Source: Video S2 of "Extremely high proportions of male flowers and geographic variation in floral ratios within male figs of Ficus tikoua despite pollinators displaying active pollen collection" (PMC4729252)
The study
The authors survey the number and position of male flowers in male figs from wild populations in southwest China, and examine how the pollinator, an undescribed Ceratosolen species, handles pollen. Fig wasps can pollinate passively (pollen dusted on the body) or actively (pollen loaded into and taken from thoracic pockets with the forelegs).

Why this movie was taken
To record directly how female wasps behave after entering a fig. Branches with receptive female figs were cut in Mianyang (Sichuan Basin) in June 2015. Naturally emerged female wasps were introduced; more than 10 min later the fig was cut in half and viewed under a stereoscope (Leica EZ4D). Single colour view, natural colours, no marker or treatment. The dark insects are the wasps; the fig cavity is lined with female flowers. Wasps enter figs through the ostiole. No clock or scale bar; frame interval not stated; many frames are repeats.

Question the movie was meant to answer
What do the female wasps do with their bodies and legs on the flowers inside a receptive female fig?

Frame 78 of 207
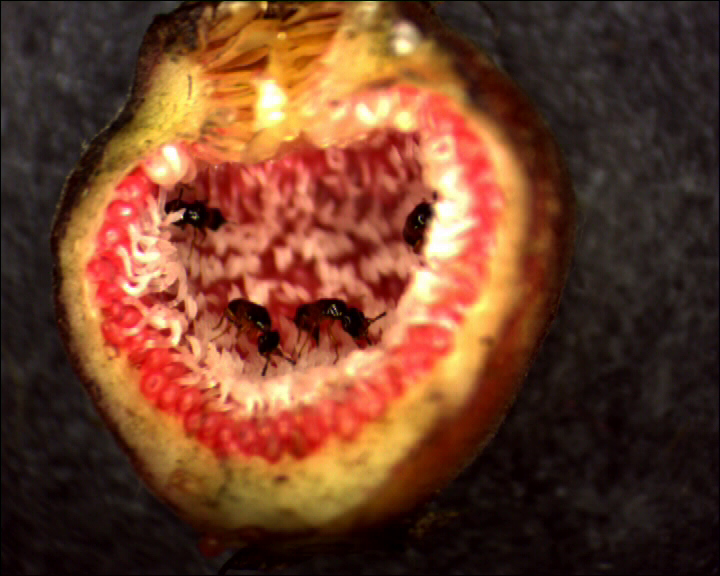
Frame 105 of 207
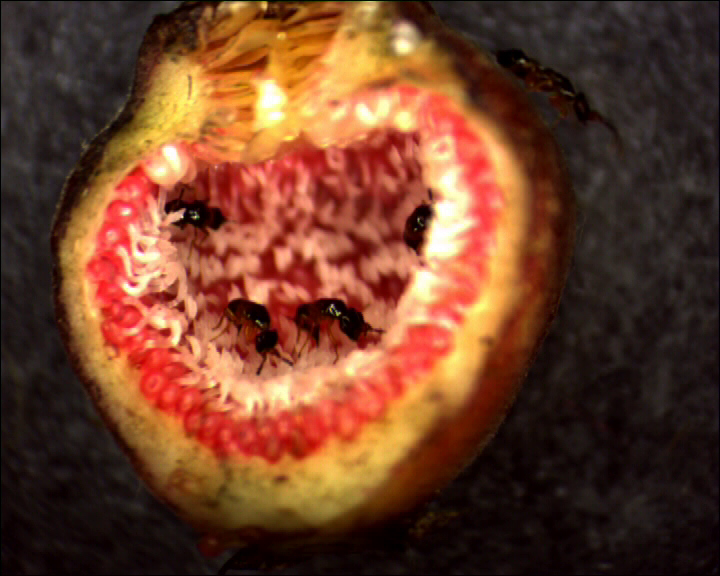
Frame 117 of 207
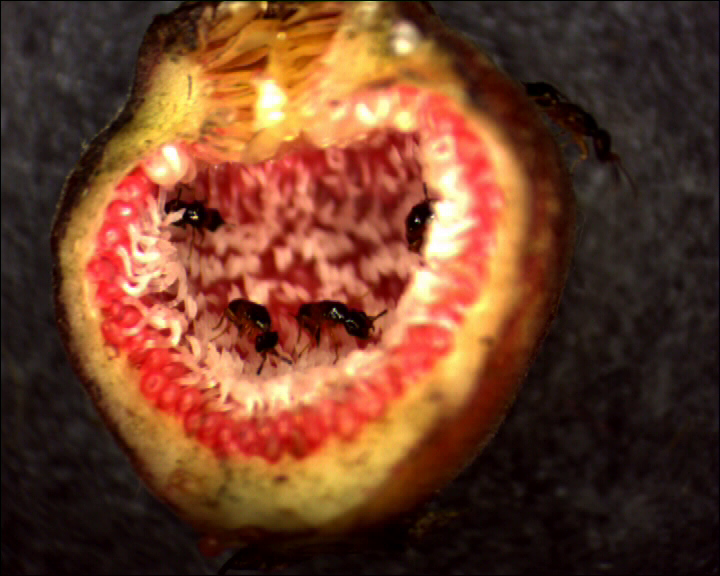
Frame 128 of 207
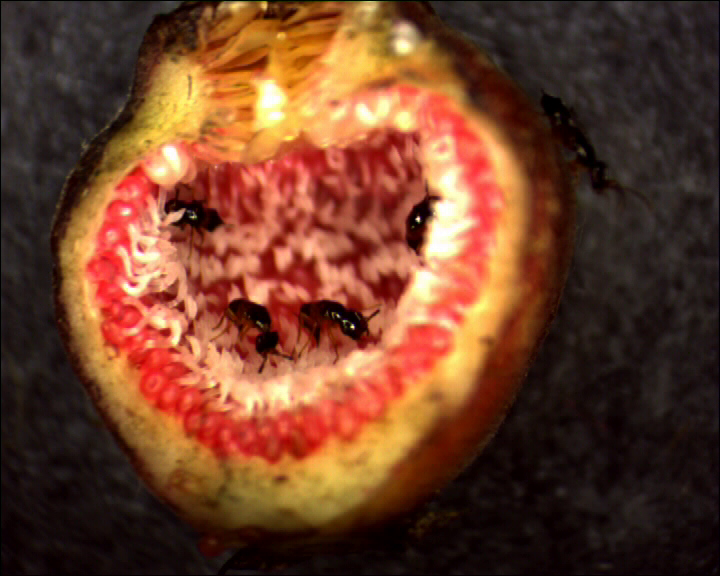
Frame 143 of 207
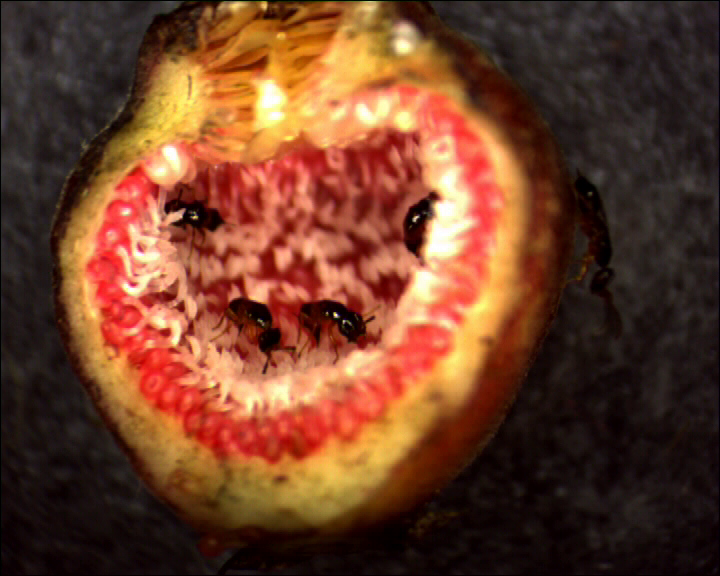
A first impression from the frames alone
Sustained fore-and-aft leg strokes beneath the thorax. Frames: from about frame 59 the pale legs beneath the thorax alternate between a position close behind the head and one folded back, so the gap of exposed flowers opens and closes, while head and gaster hardly move. Known: active fig pollinators move forelegs between ventral thoracic pockets and stigmas. Inference: this is the movie's best candidate for active pollination in a female fig, where the wasp gains no offspring. Pollen, pocket contact and stigma contact are unresolved, so leg grooming remains possible.

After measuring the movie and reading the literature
Fig wasp strokes forelegs while apparently probing flowers
Inside a cut-open female fig, one of four wasps settles in a hunched pose and repeatedly swings its front legs back and forth under its chest, probably the pollen-placing behaviour the authors already report from this video, although no pollen can be seen.

What cannot be tested comes first: this movie shows no pollen, no entry into a pocket and no touch on a stigma, and it has no pollen-free control. It shows leg movement, not pollination.

The movement is real, in one of the four wasps in the cavity. This floor wasp first moves about with its legs extended onto the flowers, then at about frames 51-63 it settles, hunches and bends its head down. The amber legs between head and thorax then swing repeatedly from a position close behind the head to one folded back, uncovering the flowers. I used only the 54 distinct images, and the fig is still to within 0.1 px. Boxes at the two leg positions change in opposite directions (r = -0.56, p = 0.002). I had picked those boxes from the same frames, so I repeated the test on held-out halves: r = -0.54, p = 0.005, and r = -0.48, p = 0.028. Flowers show no such effect.

Several measurements weaken the contrast with other wasps. The second floor wasp and the left-wall wasp each pass this test in one direction, though not in both, possibly through head movement and glints. Their visible legs look largely still, and the right-wall wasp's legs are mostly hidden. Before the wasp settles there is no alternation (r = +0.29), but whole-body movement makes that a poor control. No stroke rate can be given.

The best explanation is active pollination during an attempt to lay eggs, about 0.72 likely, with grooming at about 0.20. Most of the support comes from outside the movie. The authors' electron micrograph shows pollen pockets and combs on the underside of the mesosoma, and 13 of 15 naturally emerged females had pollen in their pockets. In Video S1, one wasp in a male fig makes foreleg sweeps in what the authors call pollen collection.

The finding is in the source paper, which cites this movie for wasps that 'deposited pollen onto the stigmas when they were ovipositing', from 10 figs. All four figures were opened; none plots this behaviour, and the supplementary images could not be viewed. The first reader's point that she gains no offspring is expected: an earlier paper on this fig says active pollinators do this even in female figs, and another states that forelegs place the pollen.

What is left as new is a measurement of alternation in one animal. It is ordinary and already reported.

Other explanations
1. Leg or body grooming without pollen transfer, about 0.20. For: contact points unresolved; grooming can also be rhythmic and done at rest. Against: antennae are held out rather than cleaned, the bout is long, and it follows the settled pose. None of these excludes it.
2. Bracing or repositioning during ovipositor insertion, about 0.06. For: the back rises slowly over the same frames. Against: leg alternation is much faster than that drift.
3. Response to cutting or light as sole cause, about 0.02. Against: no clear stroking in neighbours, but two of them give one-direction signals and the right-wall wasp's legs are mostly hidden, so this contrast is weak.
4. Artefact: duplicates, camera shift and compression are excluded (at most 0.1 px; flower controls about 30-50 times smaller). Glints and head motion can mimic the two-box statistic in other wasps, but in wasp 1 the legs themselves are seen changing position.

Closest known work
PMC4729252 (source, opened): nearest; same movie, same behaviour, stronger claim (pollen deposited on stigmas while ovipositing, 10 figs). Left as new: only a measurement of the alternation in one wasp.
PMC4256256 (opened): F. tikoua phenology; described Ceratosolen are active pollinators and perform the deposition even in female figs where they cannot oviposit. No foreleg filming found in the passages read.
PMC3900511 (opened): active fig wasps deposit pollen on stigmas using their forelegs; general statement in a pollen-shape study.
PMC13164637 (opened): SEM of pollen on active and passive fig wasps; only a methods passage matched.
PMC10760673 (opened): no match for foreleg, pocket or stigma.
Galil's papers and Jousselin and Kjellberg 2001 are cited by the source, not opened.

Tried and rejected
Single mean-brightness box: dominated by slow drift. Kymograph: confounded by head drift. Body registration jumped about 2 px after frame 167, so the box tests are unregistered. Box choice from the same data was circular; redone on held-out halves, with weaker p values. The claim that neighbours clearly do not stroke was narrowed, because two gave one-direction signals. Pre-onset comparison is confounded by whole-body motion. In S1 I could only show local change (foreleg area 17.8 against background 3.5-3.7 grey levels), and the S1 head area was larger still (24.2), so the S1 sweeps rest on visible leg positions and blur arcs, not on that number. Stroke rate abandoned. Searches returned no evident measurement of foreleg strokes in female figs.

